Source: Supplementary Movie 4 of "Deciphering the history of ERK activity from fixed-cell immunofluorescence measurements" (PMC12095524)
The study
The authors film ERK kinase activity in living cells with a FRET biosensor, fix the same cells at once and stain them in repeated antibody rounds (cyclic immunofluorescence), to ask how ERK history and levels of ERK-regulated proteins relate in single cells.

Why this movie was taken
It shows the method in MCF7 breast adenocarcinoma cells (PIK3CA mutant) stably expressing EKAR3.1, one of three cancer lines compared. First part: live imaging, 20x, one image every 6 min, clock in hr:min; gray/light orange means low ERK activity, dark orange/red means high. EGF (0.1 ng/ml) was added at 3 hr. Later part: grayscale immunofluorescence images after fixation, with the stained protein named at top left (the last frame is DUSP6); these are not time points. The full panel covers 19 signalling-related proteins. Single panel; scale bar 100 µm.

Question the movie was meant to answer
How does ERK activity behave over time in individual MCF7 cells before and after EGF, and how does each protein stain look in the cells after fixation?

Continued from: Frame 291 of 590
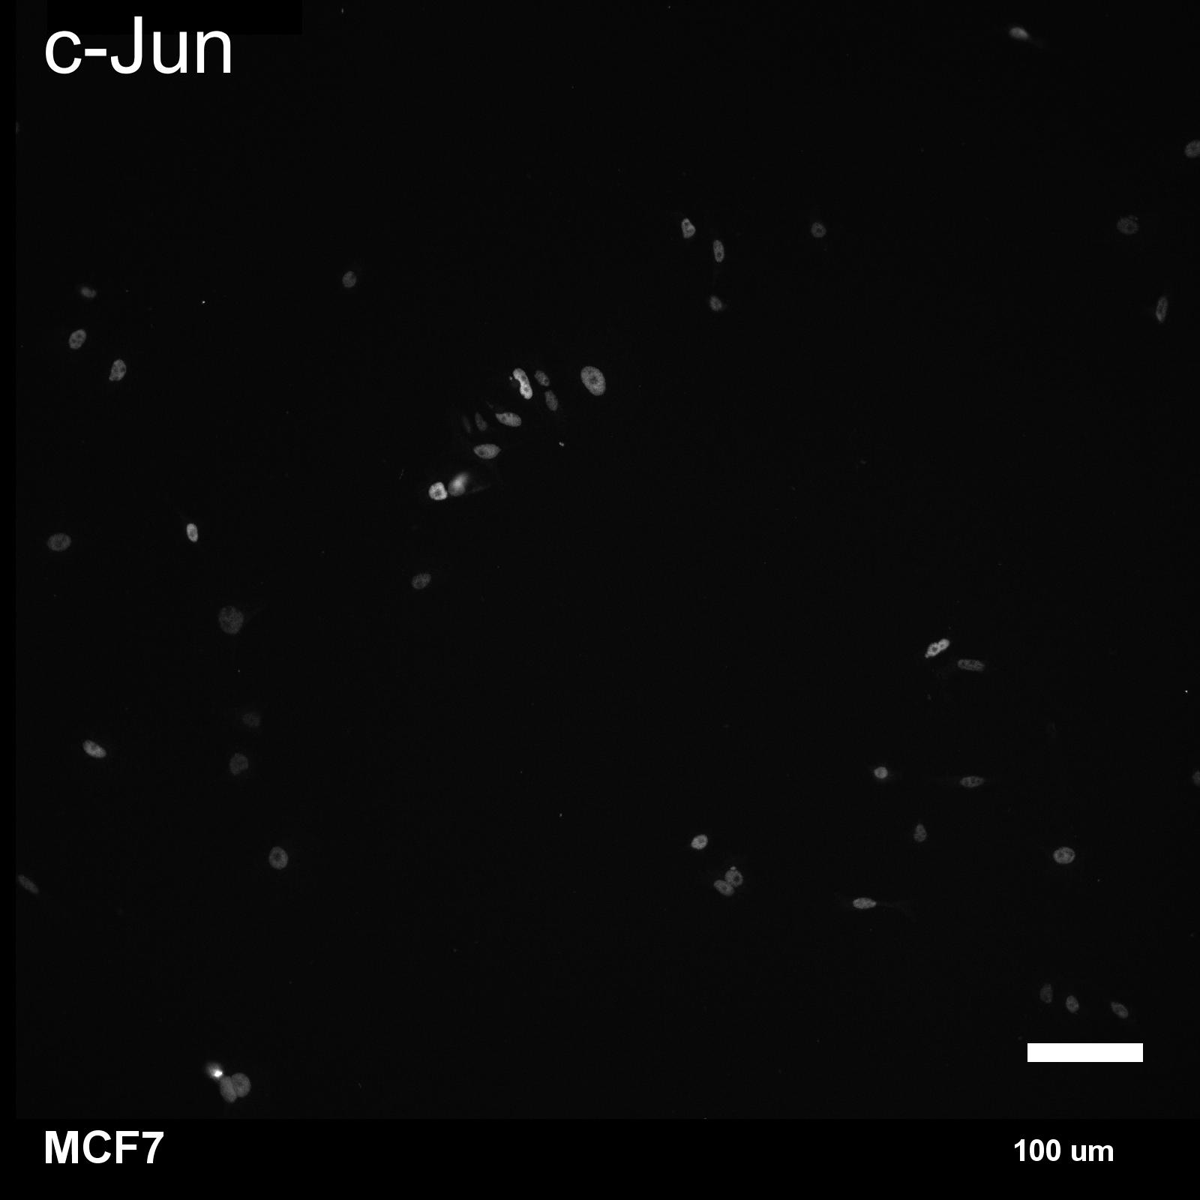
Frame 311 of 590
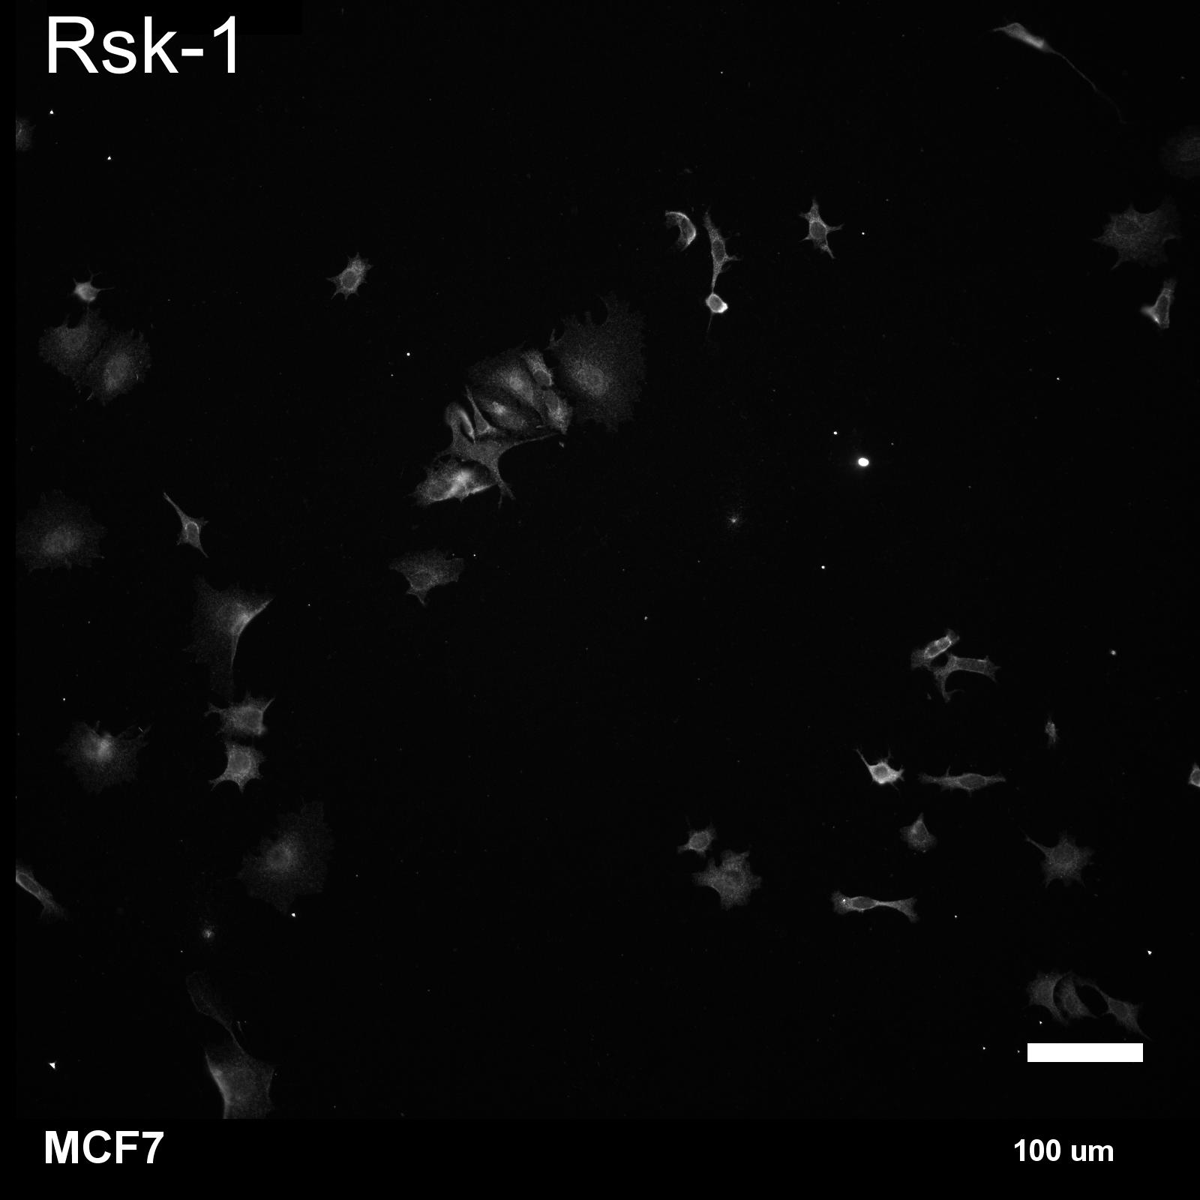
The fixed MCF7 cells keep Rsk-1 mainly in the cytoplasm, the reverse of nuclear c-Jun. Rsk-1 is a kinase that docks ERK directly and is activated by it; in other cells, some active Rsk-1 then enters the nucleus. Small process-bearing cells, including the left one, have darker nuclei ringed by stain, so most of their Rsk-1 is outside. The label names the protein, not its phosphorylated form, so brightness probably reports how much kinase is available rather than how active it is.

Most attached cells contain Rsk-1, consistent with a standing pathway component rather than a pulse-induced product like Egr-1. Compact cells are generally brighter and spread cells fainter with brighter centres, so cell thickness probably explains part of the variation.

The touching lower-centre nuclei share one star-shaped outline with no resolved boundary. Their unequal Egr-1 still favours two tightly apposed cells, but a binucleate cell is not excluded.

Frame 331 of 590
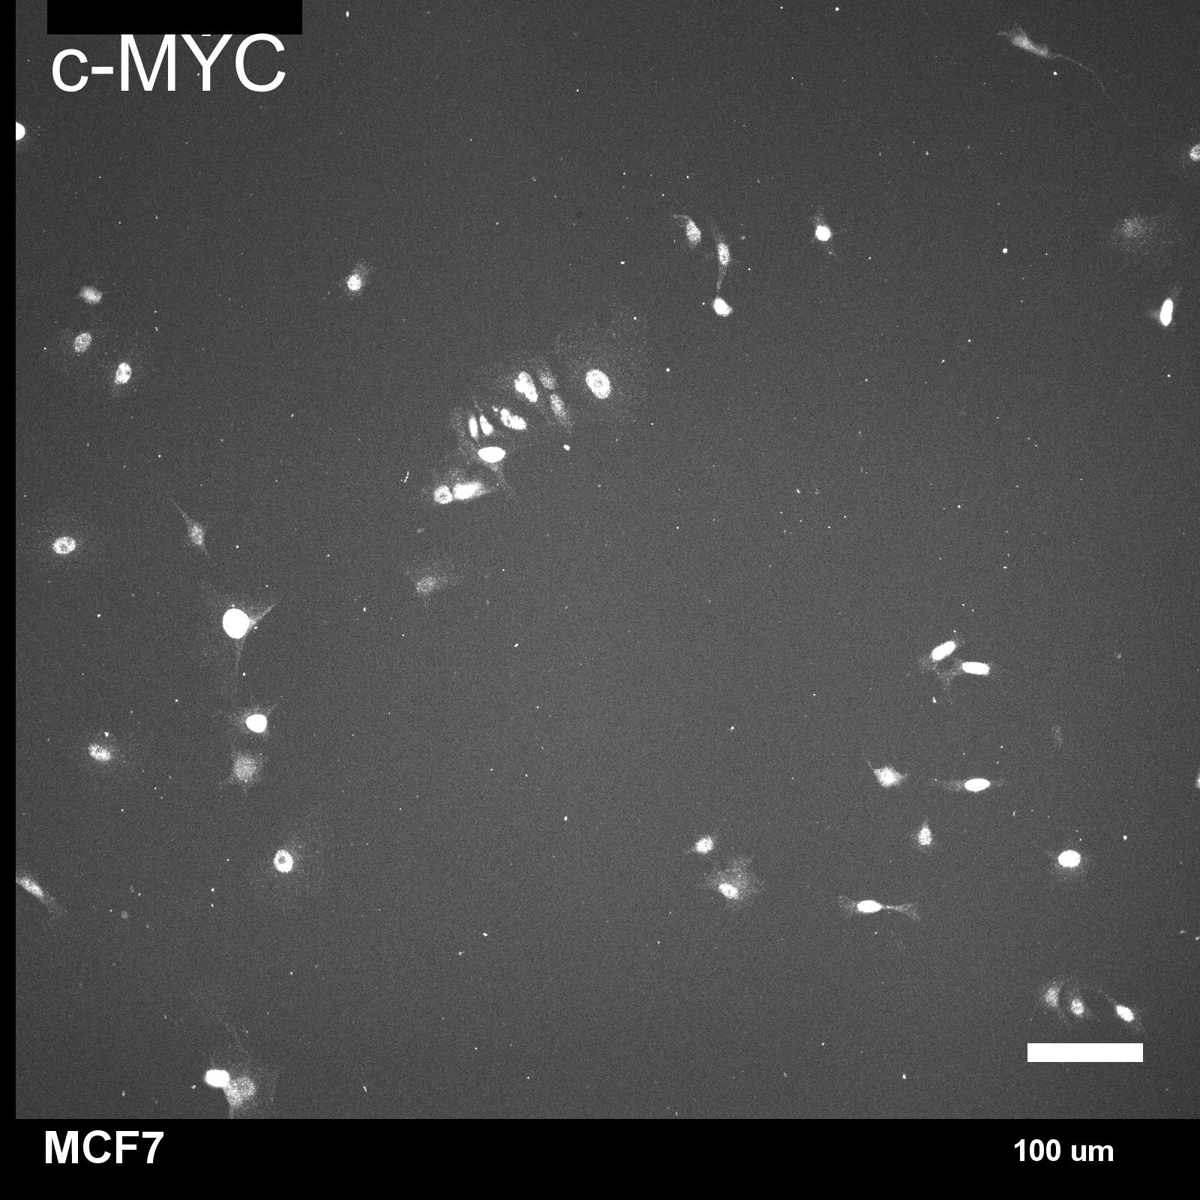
The fixed MCF7 cells concentrate c-MYC in their nuclei, as expected for a transcription factor, but in very unequal amounts. On the left, two neighbours with similar Rsk-1 differ sharply: one has intense nuclear c-MYC, the other only a diffuse haze. Supply of the kinase therefore does not set c-MYC level.

In other cells, ERK phosphorylates c-MYC at Ser62 and slows its degradation, giving a protein that normally lasts well under an hour, while AKT restrains GSK3, which promotes its destruction. Strong c-MYC could thus reflect recent ERK activity, the PIK3CA-driven arm, or both.

The large left nucleus adds c-MYC to its strong Egr-1 and Fra-1, and the Egr-1-high, Fra-1-low spindle cell is also strong, as a short-lived response would predict. But the Fra-1-rich, Egr-1-poor nucleus right of the cluster carries clear c-MYC too, so Egr-1 and c-MYC are not interchangeable. The stretched display saturates many nuclei and hides differences among them.

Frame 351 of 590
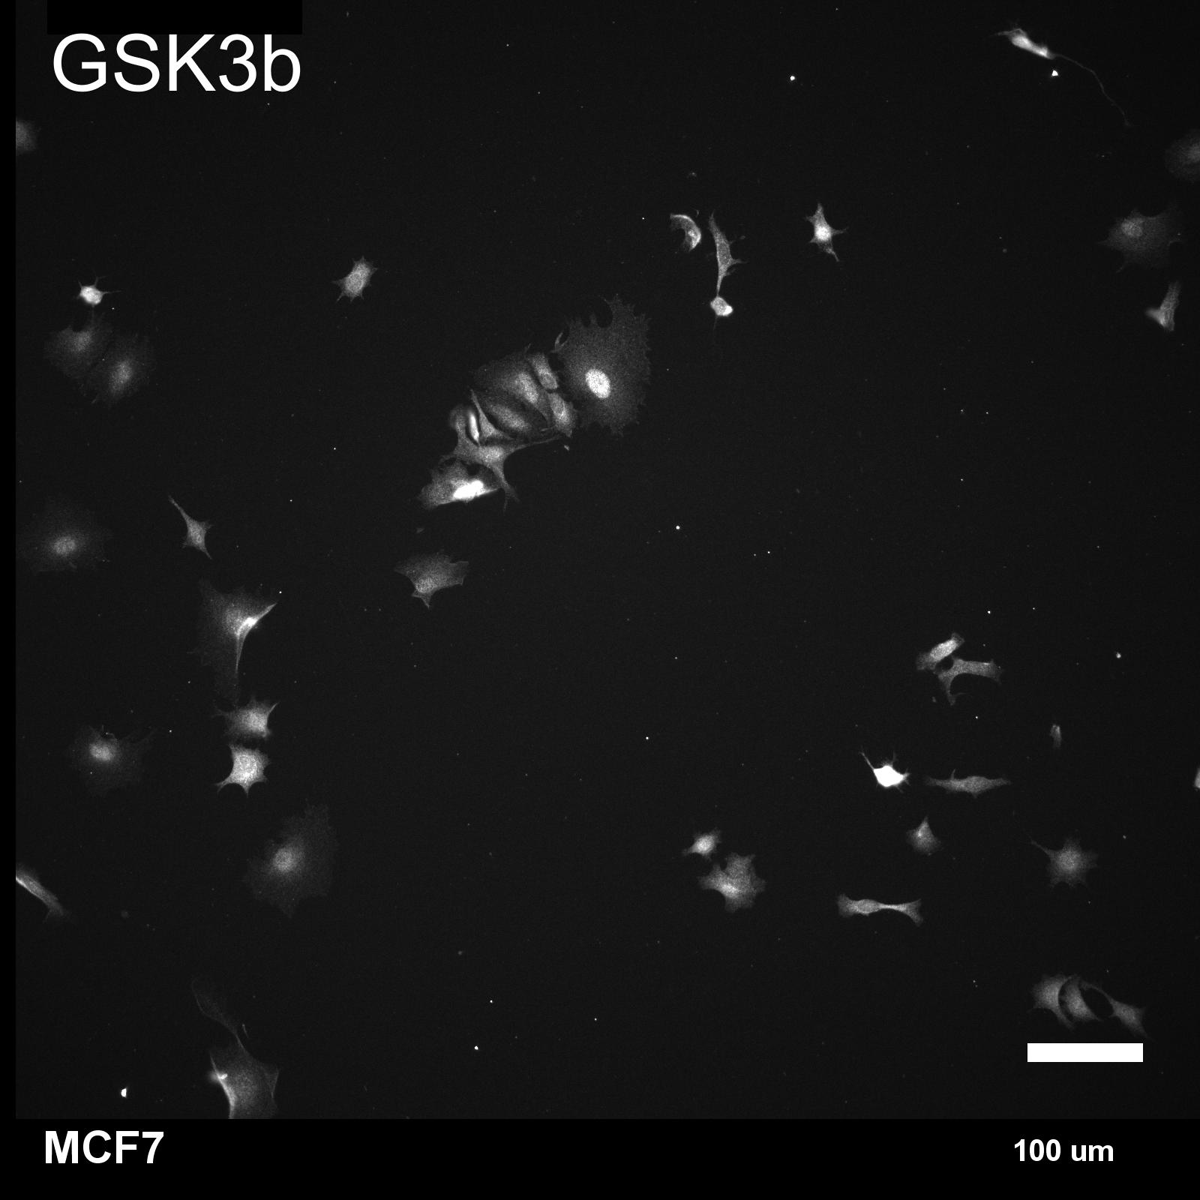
The fixed MCF7 cells carry GSK3β through whole cell bodies and processes, unlike nuclear c-MYC, as expected for a kinase with many cytoplasmic targets. Some spread cells are brighter over the nucleus, most clearly the Fra-1-rich cell right of the cluster. Its sharp nuclear edge suggests real nuclear enrichment, not just thickness. In the large left cell, GSK3β instead follows a bright wedge beside the c-MYC-rich nucleus, probably a thick fold or edge.

GSK3β amount does not simply oppose c-MYC. The two left-hand neighbours fit weakly, the c-MYC-poor one being slightly brighter, but the nucleus right of the cluster and one at the cluster's lower end are strong for both. In other cells, AKT and RSK inhibit GSK3β by phosphorylating Ser9. The label names only the protein, so activity remains unknown and could differ between cells with similar amounts.

One compact lower-right cell is exceptionally bright despite only moderate c-MYC; high expression, thickness or nonspecific binding could explain it.

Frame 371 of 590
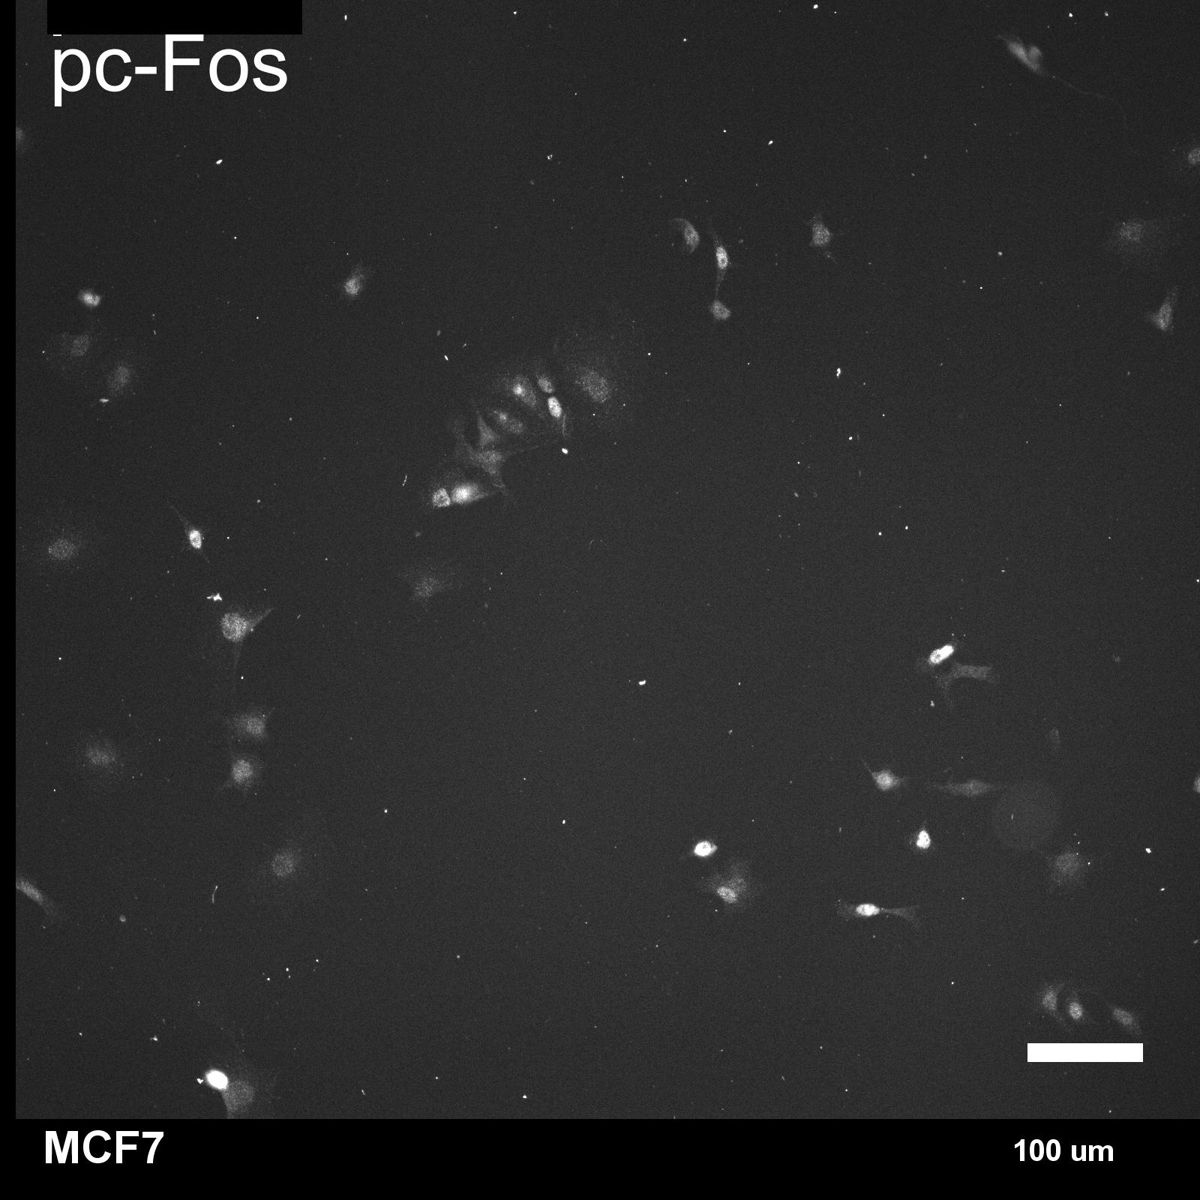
The fixed MCF7 cells restrict phosphorylated c-Fos ("pc-Fos") mainly to nuclei, and only a minority are strong, unlike the broadly distributed GSK3β. In other cells, ERK induces c-Fos as an immediate-early gene, then ERK and RSK phosphorylate and stabilise it. High signal therefore probably marks ERK activity that lasted long enough to make the protein and modify it.

Neighbours split sharply. In the touching pair on the right, one nucleus is intense and the other only weakly stained, a roughly fivefold difference that exceeds their twofold difference in GSK3β, so cell thickness alone does not explain it. The two lower-centre nuclei in the star-shaped outline are also unequal, as for Egr-1, so a short-lived response separates them where c-Jun did not. The Fra-1-rich nucleus right of the cluster is faint, which would fit Fra-1 retained after earlier activity. The cell exceptionally rich in GSK3β is only moderate.

Several of the brightest nuclei are small and compact, so thickness or nonspecific binding may contribute.

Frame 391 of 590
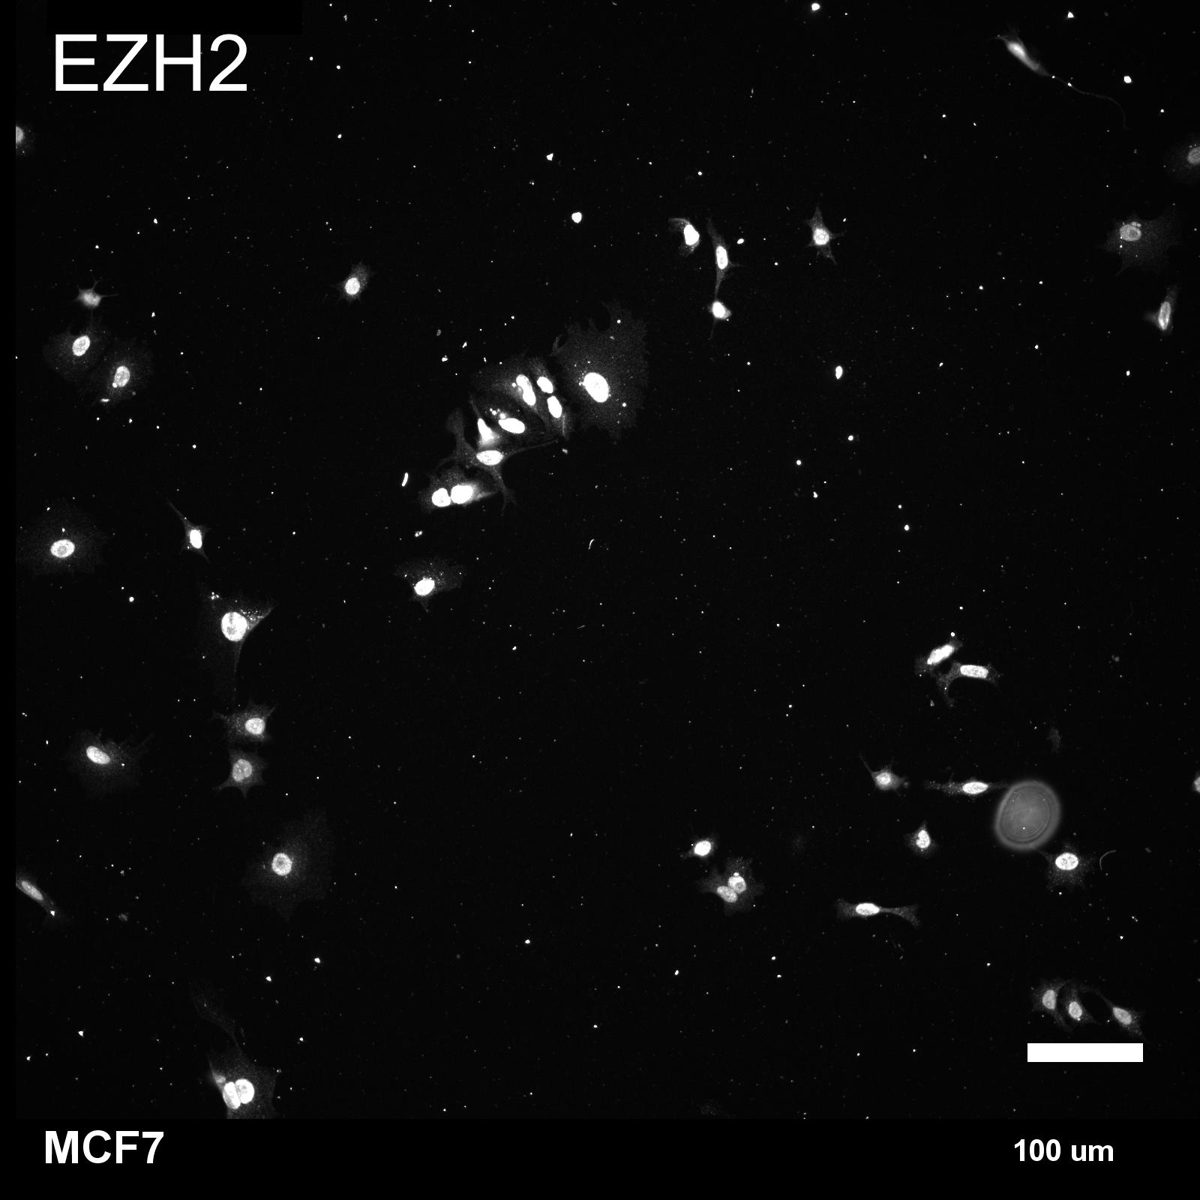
The fixed MCF7 cells hold EZH2 in almost every nucleus, a much more uniform pattern than pc-Fos. EZH2 is the enzyme of the PRC2 complex that methylates histone H3 at lysine 27 to silence genes, so nuclear retention is expected, and dark, probably nucleolar gaps remain.

Cells that split sharply for pc-Fos now look alike: both nuclei of the touching right-hand pair are strong, and the star-shaped outline's two nuclei are similar. The Fra-1-rich nucleus right of the cluster, faint for pc-Fos, is among the brightest. Conversely, some compact pc-Fos-positive cells, including one at the upper left, have relatively weak EZH2, so shared thickness cannot explain both patterns.

In other cells, E2F drives EZH2 during proliferation, and ERK-ELK1 can raise it in breast cancer. EZH2 here therefore probably reflects cell-cycle state or slower ERK input rather than recent pulses. Display saturation exaggerates the uniformity.

